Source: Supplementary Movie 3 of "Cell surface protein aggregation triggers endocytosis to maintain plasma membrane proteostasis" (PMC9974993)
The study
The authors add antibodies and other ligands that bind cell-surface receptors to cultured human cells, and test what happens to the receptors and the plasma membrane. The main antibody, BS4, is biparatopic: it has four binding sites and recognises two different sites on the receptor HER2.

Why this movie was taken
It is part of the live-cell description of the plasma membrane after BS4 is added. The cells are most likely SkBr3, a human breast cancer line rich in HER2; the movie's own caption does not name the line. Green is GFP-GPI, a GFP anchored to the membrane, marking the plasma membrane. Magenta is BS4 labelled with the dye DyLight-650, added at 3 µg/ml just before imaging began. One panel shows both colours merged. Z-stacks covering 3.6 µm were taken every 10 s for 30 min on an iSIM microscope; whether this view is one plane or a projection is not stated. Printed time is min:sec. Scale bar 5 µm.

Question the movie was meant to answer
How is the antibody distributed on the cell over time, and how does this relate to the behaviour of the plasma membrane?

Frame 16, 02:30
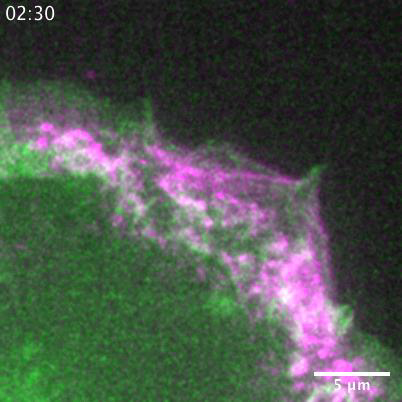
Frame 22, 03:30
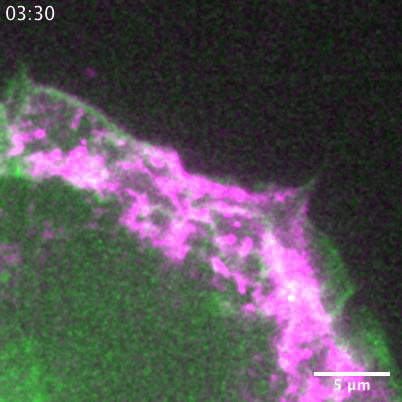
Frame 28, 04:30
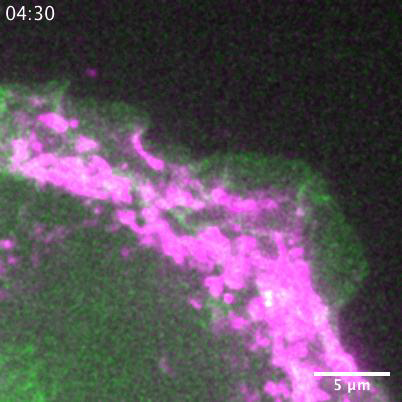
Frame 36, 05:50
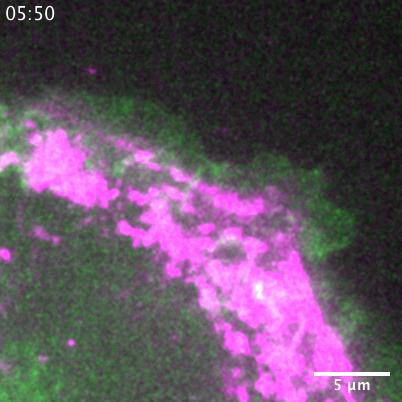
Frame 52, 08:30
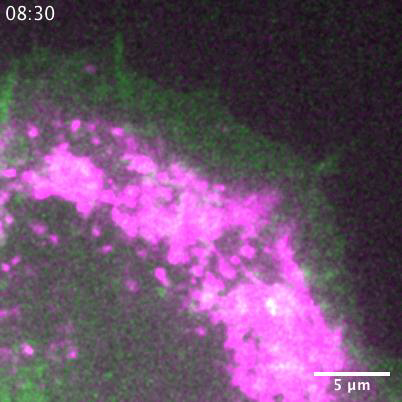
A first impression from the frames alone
The first lamella takes up BS4 evenly, but every lamella regrown after the first sweep stays BS4-poor. Seen: by 01:20-02:00 the spread lobe carries diffuse BS4. After it collapses and regrows (from about 03:30), the new sheet has GFP-GPI but clearly less BS4 per GFP-GPI, and this persists for many minutes behind a sharp boundary at the belt. Known: GPI-anchored GFP is usually mobile, and free antibody should still be in the medium. Inference: crosslinked HER2 may be too large or anchored to re-enter, so one retraction cycle could turn a mobile receptor into one excluded from new lamella. A diffusion barrier at the lamella base, or loss of free HER2, would look similar.

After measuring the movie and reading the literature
Regrown cell edge lacks the swept-back antibody
In one of two cells that could be compared, the thin cell edge that grows back after its first pull-in contains membrane but little of the added antibody, which the paper itself already states; the other cell does not do this.

Antibody that ties receptors together can be dragged inwards by a moving cell edge. The first reader saw that the first edge sheet carries BS4, but that sheets regrown after the sweep do not.

What could not be tested comes first. The files show antibody, not receptor, and hold no monovalent fragment or FRAP, so trapping of crosslinked HER2 is inference. And the one independent cell speaks against a general rule: in Movie 6, lobes that retract and regrow keep diffuse BS4 to 15 min. The depletion is seen in 1 of 2 cells. Movies 2 and 4 show the main cell again and add no independent support.

Within that one cell the observation holds. By 01:40 BS4 reaches the rim of the first sheet, though BS4 per GFP rises inwards from 0.57 to 0.79 over the outer 3 µm. Across the edge the ratio peaks at 1.65 as the sheet collapses on its base at 03:30, then falls to 0.44 at 04:50 and 0.19 at 10:10, while GFP is first unchanged. A regression allowing for belt blur gives 0.52-0.59 at 01:40-01:50 and less than 0.52 in 27 of 27 printed frames from 04:50 on, 0.07-0.33. Not every measure is clean: the contrast slope overlaps its own values at 01:10-01:30, and the uncorrected ratio is back at 0.6-0.7 during the second retraction and 0.52-0.64 late, when GFP has faded. On two of four lines the belt front hardly moves from about 5 to 14 min while the edge does; on the corner it recedes, on the flank it could not be found, and on the arch it fades after about 17 min.

The likely cause is capping of crosslinked HER2, about 65% for this cell. Support comes from elsewhere: a tetravalent biparatopic anti-HER2 IgG stops HER2 recovery after bleaching. Plain using-up of HER2 would look the same. Antibody running out is less likely, since red signal outside the cell rises to 12 min, but that may be partly haze and it later falls.

The source paper already reports the result: re-extended lamellipodia 'were now depleted of bound antibody', and Fig. 2d shows this cell with a green sheet ahead of the belt at 4:50. Capping of HER2 by another biparatopic antibody in SK-BR-3 cells is also known. What remains is a blur-corrected number, a longer time course and the Movie 6 exception. Verdict: real in one cell, already in the paper, mechanism untested.

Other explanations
(a) HER2 is simply used up: most is in the belt or internalised, so new sheet is receptor-poor without any exclusion. Not excluded, 20%. (b) Free antibody ran out and unlabelled HER2 is abundant in new sheet: 5%. Red outside the cell rises to about 12 min, but falls from 49 to 38 afterwards, and part may be out-of-focus haze since it is higher nearer the cell. (c) A standing barrier at the sheet base: 5%; label reaches the rim before the sweep, which speaks against a barrier at that time but not one formed later. (d) Continuous rearward clearing of newly bound receptor: part of the best explanation, not separable here. (e) Bleaching, focus or display: about 5%. GFP step is unchanged at first and GFP fading raises rather than lowers the ratio; DyLight bleaching was not measured.

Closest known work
PMC9974993 (source, opened): nearest; same movie and the same depletion stated. Left as new: a blur-corrected ratio, lower BS4 in the sheet past the 4:50 of Fig. 2d, and the contrast with the Movie 6 cell. PMC8213836 (opened): tetravalent biparatopic anti-HER2 IgG '441' gives complete HER2 lockdown by FRAP in BT474; no lamellipodia found by word search. PMC8217238 (opened): biparatopic DARPins or two antibodies together immobilise HER2, single antibodies only partly. PMC10011572 (opened): biparatopic zanidatamab gives polarised HER2 caps in 10-15% of SK-BR-3 cells; caps, not sheet regrowth. PMC10238861 (abstract only): clustering and transport by cortical flow in worm zygote. Older capping work on fibroblast lamellae is recalled from memory, not found by my searches.

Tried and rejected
Raw BS4/GFP by depth is confounded by belt blur; three other measures were used, and all fell after f22. The f92-104 rise was not taken as re-entry because the edge was retracting towards the belt; the regression still rose to 0.33 at f104, so some re-entry is not excluded. Flank kymograph gave no front, and edge tracing was noisy on several lines. Movie 6: BS4 in the outer ring stays 85-183 units; its BS4/GFP rise from 1 to about 6 is mostly GFP fading from 86 to 15; gain unknown, ring measure coarse. A claim that the front is stable for 25 min was dropped: the measurements do not support it.

